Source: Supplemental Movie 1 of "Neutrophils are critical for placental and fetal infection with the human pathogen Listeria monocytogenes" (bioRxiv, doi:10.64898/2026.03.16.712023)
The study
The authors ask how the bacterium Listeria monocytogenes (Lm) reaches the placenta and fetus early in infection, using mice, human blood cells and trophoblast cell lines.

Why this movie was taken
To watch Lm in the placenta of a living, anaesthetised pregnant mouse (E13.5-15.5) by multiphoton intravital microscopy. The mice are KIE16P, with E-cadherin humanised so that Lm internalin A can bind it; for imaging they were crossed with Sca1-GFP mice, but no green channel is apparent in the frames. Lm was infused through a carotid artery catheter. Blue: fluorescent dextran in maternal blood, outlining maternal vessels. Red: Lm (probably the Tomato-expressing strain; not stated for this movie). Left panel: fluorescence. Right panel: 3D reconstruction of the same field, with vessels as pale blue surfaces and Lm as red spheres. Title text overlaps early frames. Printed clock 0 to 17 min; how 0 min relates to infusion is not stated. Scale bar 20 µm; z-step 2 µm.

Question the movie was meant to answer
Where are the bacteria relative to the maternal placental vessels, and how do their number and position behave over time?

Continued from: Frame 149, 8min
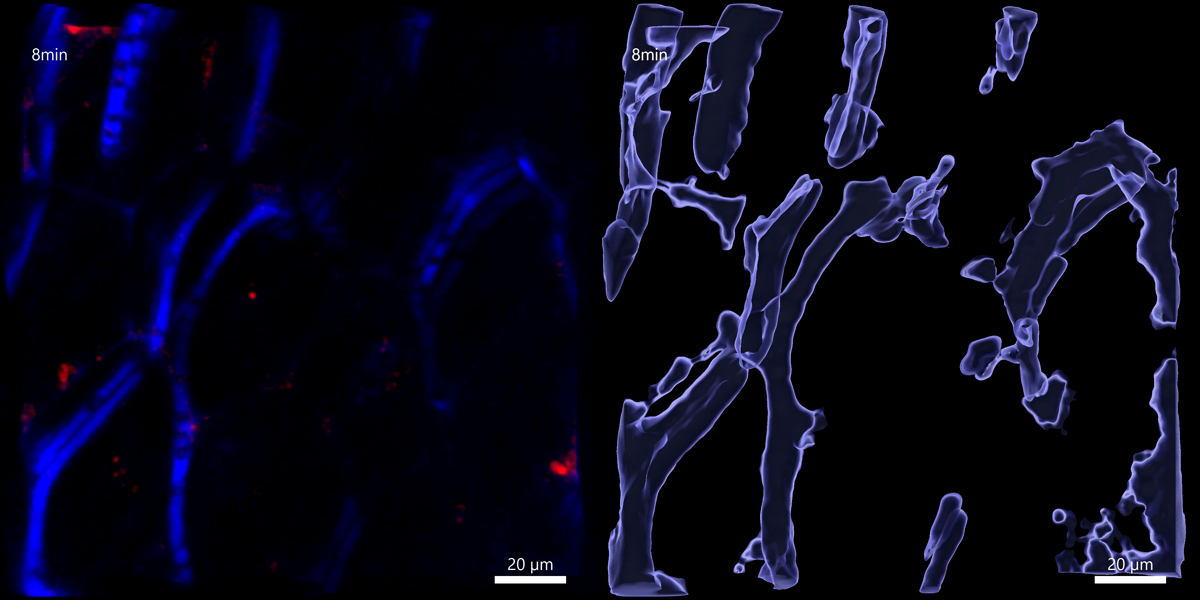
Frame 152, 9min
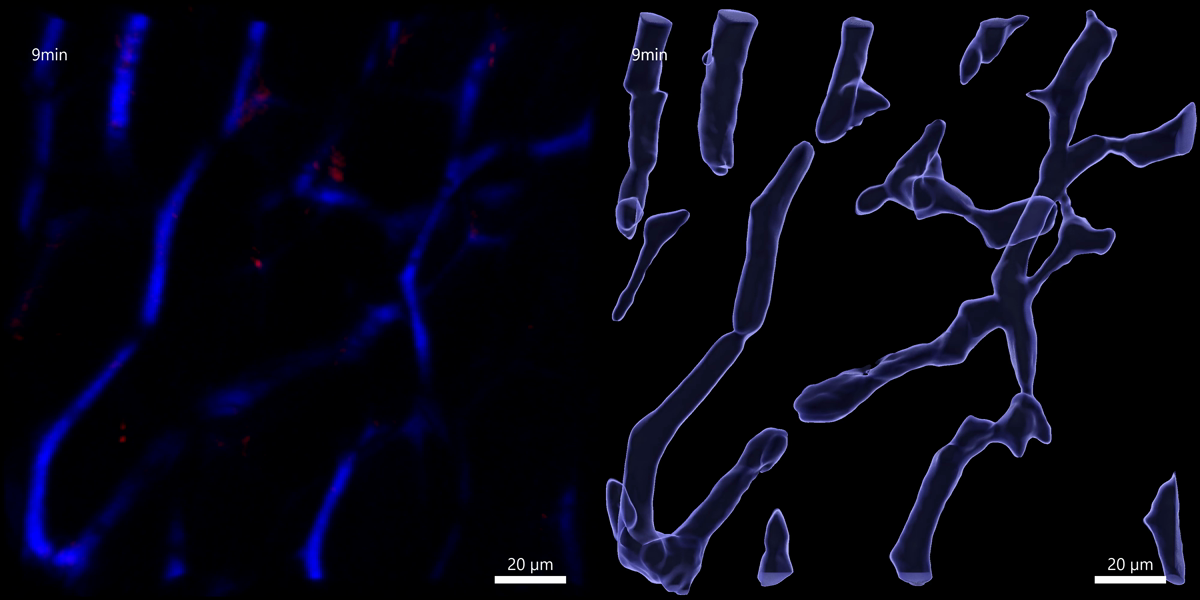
The maternal channels were not rerouted: the trunk and its side branches return together in a single step, with single outlines, while the arched channel disappears. This confirms that tissue movement or refocusing redrew the network at 8 min.

The return also tests which Lm were held. The loop spot and the lower-left pair both shift about 10 µm in the same direction, as expected if both are anchored in the same moving tissue. Signal also persists at the upper side branch, beside the upper vessel and, faintly, near the upper right vessel. By contrast, the bright bacteria on the trunk and lower branch do not reappear with their plasma, so their stay was probably brief, although a slightly different depth could hide them.

The large edge patches are mostly gone, which makes stable bacterial clusters there unlikely. No spheres mark the remaining residents, most of which still lie beside or beyond filled plasma; crossing remains unproven.

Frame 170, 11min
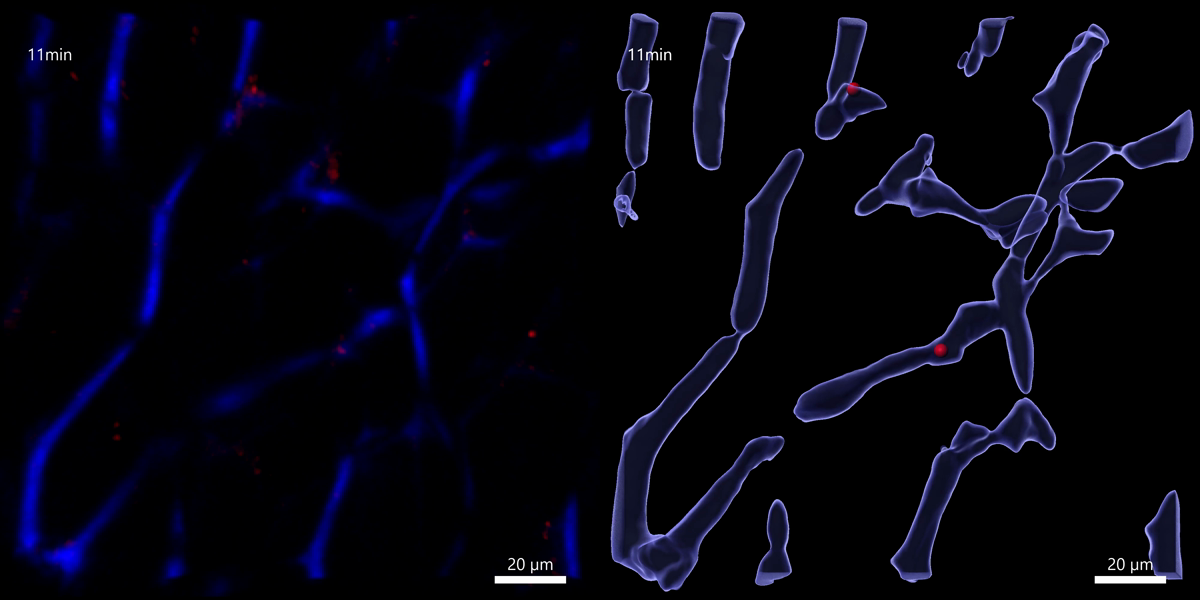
Lm signal returns on the lower side branch, at the same place where it was seen at 0 to 2 min. It is distinct for four successive views, about a minute from 10 min, and makes the same small shifts as the channel around it. Weak signal has flickered there in between, so this looks more like an old resident brightening or coming into focus than a fresh arrest. The bright bacterium seen at 8 min lay a few micrometres farther up the branch and was probably only passing. Adhesion to the trophoblast lining, wedging or residence in a stalled blood cell could each hold the resident against flow; internalin A's role remains untested.

A speckled group also sharpens below the lower side branch at about 10 min and stays to 11 min. Only faint grains had flickered there since about 4 min, so better focus may reveal it, although later arrival is possible. The distant right, side-branch and upper-vessel groups also remain, while the loop resident brightens and then fades to a speck.

Spheres rise to four and end at two, marking persistent sites intermittently, so they show neither a new wave nor clearance. Brief dark banding in an upper left vessel suggests continued red-cell passage.

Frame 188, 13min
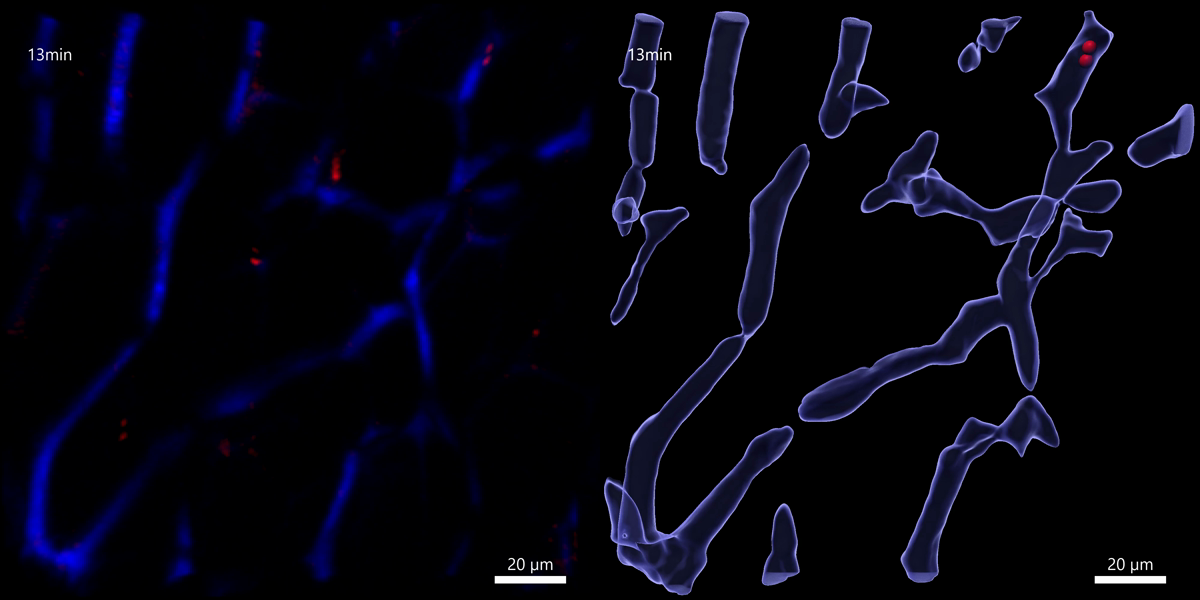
Lm settles into long-term residence in and beside maternal channels, and little new Lm arrives. In the upper right vessel, signal stays over or against the plasma throughout and sharpens into a close pair by 13 min. Lm has been seen on this segment in nearly every view since 0 min, so the simplest reading is one long-held group, although replacement cannot be excluded. Repeated dark bands in an upper left vessel suggest that red cells still pass nearby.

The lower side-branch signal dims and is barely detectable by 13 min, while its channel stays filled. It flickers back near the end of the interval, so dimming or a small depth change explains this better than detachment. A bright signal about 3 µm across appears beside the lower right vessel near 12 min and stays for two views, but it disappears as that vessel fades, so its fate is unknown.

The loop, side-branch and lower-left residents persist, as do the specks below the lower side branch. Their flickering brightness is no evidence of growth, and the two spheres again miss most of them.

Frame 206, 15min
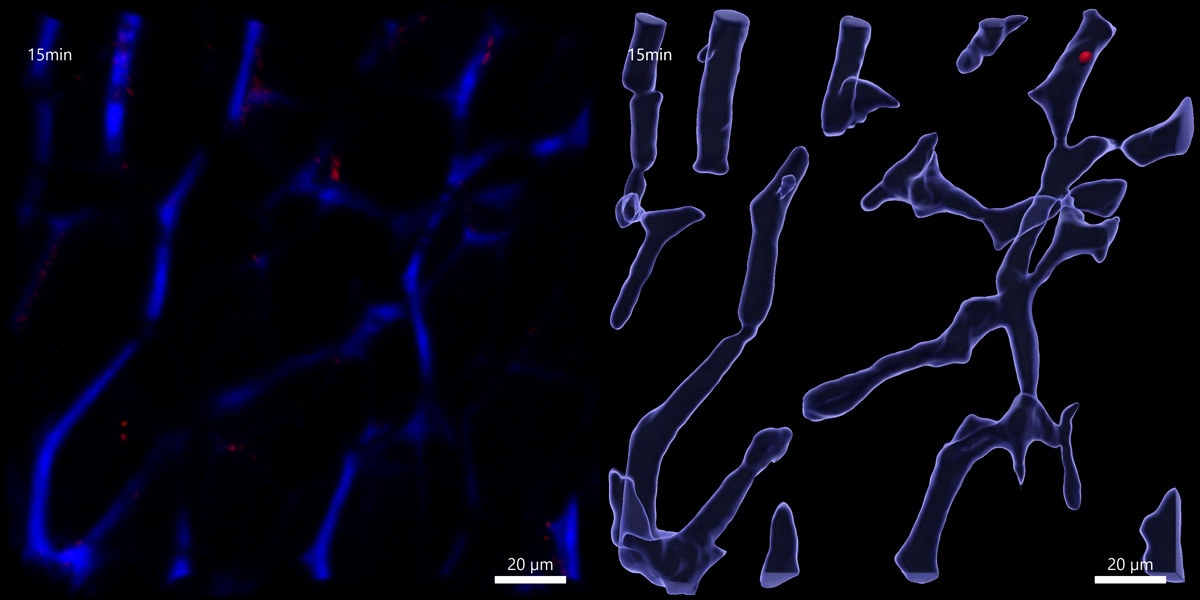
Lm holds its established sites while maternal blood keeps flowing, so retention persists without a detectable new wave of delivery. In the upper right vessel, bacterial signal stays over or against the plasma through to 15 min, strengthening the case for a long-held group. Changing dark bands in this vessel, the trunk and an upper left vessel suggest that red cells still pass, so these bacteria are probably not held by general stasis.

The upper side-branch and upper-vessel groups remain, as does the lower-left pair, while the loop resident dims to a speck. A bright spot near the lower right vessel shows briefly around 13 min; faint signal there later may or may not be the same bacterium. Weak specks still line a thin channel at the left. This beaded row has recurred since 0 min, before the main wave of Lm, so granules or autofluorescence along the channel wall are as likely as sparse bacteria. Similar fine specks in an upper left vessel are no firmer.

The trunk's new links in the reconstruction follow plasma already faintly visible, so they do not show newly opened channels. Spheres flicker between two and none, although the upper right signal persists. Crossing remains undemonstrated.

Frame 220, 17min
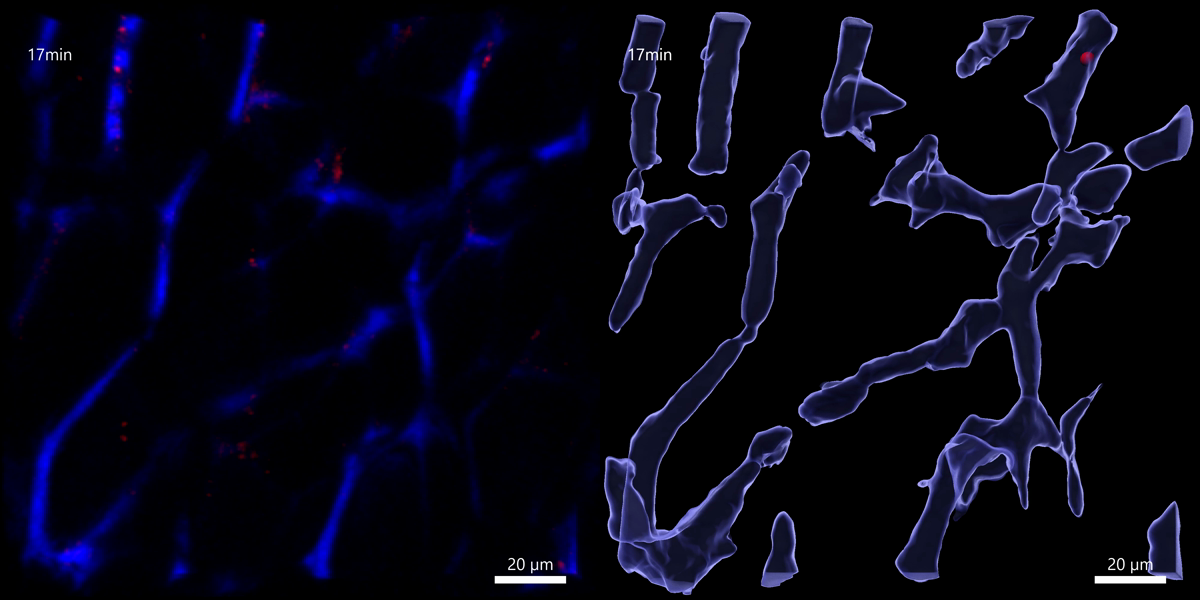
Lm ends the movie as a small set of held residents, with maternal blood probably still passing them. In the upper right vessel, signal stays over or beside the plasma with little net displacement, further supporting long-term retention there. The upper side-branch, upper-vessel, loop and distant right groups persist too, as does the lower-left pair, present in place since 0 min.

Late traffic in the plasma is sparse. One bright spot visits an upper left vessel near 16 min and is lost. Two others, about 11 µm apart, appear there only in the final view, amid dark bands suggesting red cells. A single view cannot show whether they have stopped.

More specks at the lower centre and between the long left channel and trunk do not show growth. The upper trunk link fades as the side branch broadens, favouring a small focal shift, although a local plug is possible.

Overall, the evidence favours a passing pulse, with Lm signal retained at a few sites at or near the maternal channels. Most of these sites predate the pulse. Neither the route nor crossing toward the fetus is resolved.

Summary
Maternal blood delivers Lm through narrow placental channels, and changing dark bands in the dextran-filled plasma suggest red cells keep passing. At 0 min, signal is sparse. Between 2 and 4 min, bright, compact bacteria appear in many channels at once: several line up on the trunk at 2 min, spheres rise to about 19, and five to eleven bright signals lie over plasma in each view. By 5 min almost all have gone, as expected if an infused pulse washes through. Uptake elsewhere is known, for example by splenic dendritic cells within 2 min (PMC3063765), but not seen here. Later arrivals are few, zero to three per view, and none is shown to stop in the plasma.

Fainter signals stay at fixed sites to 17 min. The upper right pair, the upper side branch, the lower-left pair and the distant right site are all present at 0 min. A weak site on the lower side branch recurs from 0 to 17 min; its clearest minute, near 10 to 11 min, is not a fresh arrest. One resident, inside the loop between the long left channel and the trunk, becomes clear only at 3 min, during the pulse, and then stays. The lower-left pair and loop resident move with the tissue at 9 min, so they are anchored, although not all fixed signals are certainly Lm. The network's sudden redrawing at 8 min was movement or refocusing.

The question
The movie answers this partly. Most bright bacteria lie over maternal plasma, best shown at 2 to 4 min. Their number peaks then and falls by 5 min, with no later wave. Most positions are brief, often limited to one view of about 20 s, but signal is found on the upper right vessel in nearly every view, which favours a retained group. Persistent signals outside filled plasma could be in tissue, cells or poorly filled channels. The spheres omit most of these, so zero at 7 and 9 min does not mean absence. With coarse sampling, no barrier label and tissue movement, the movie shows neither crossing toward the fetus nor the mechanism of retention.

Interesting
1. Fixed signals are mostly dim and granular, unlike the bright passing bacteria, and most exist at 0 min, including a beaded row along a thin left channel. They could be earlier-arriving Lm inside cells, damaged Lm or tissue autofluorescence. Anchoring is fairly sure for the clearest sites, identity is not. Pre-infusion imaging, unlabelled Lm, spectral detection and leukocyte and trophoblast labels would separate these.

2. The upper right pair stays dim and in place while brighter bacteria come and go beside it at 2 to 3 min and nearby banding suggests flow. Local adhesion or a stalled infected cell could hold it. In infected mouse placenta, parasitised red cells can stay fixed against trophoblast for at least 100 s in slow-flow areas (PMC3561179). Confidence is moderate for retention, low for mechanism. Fast line scans, leukocyte labels and comparison of wild-type with inlA-mutant Lm, in humanised and ordinary mice, would test this.

3. The pulse leaves at most a few new residents. The loop resident is the best candidate: it closes from about 7 µm to 3 µm from a small plasma-filled spot between 3 and 5 min, then stays to 17 min. It could be lodged bacteria or a crawling infected cell; a faint speck nearby at 2 min and depth changes limit confidence. Inefficient capture would agree with guinea pigs, where modelling of infection data suggested about one bacterium colonises the placenta in the first 5 h (PMC1483233). Timed infusions with blood counts, motion-corrected tracking and replicate fields could measure capture probability.

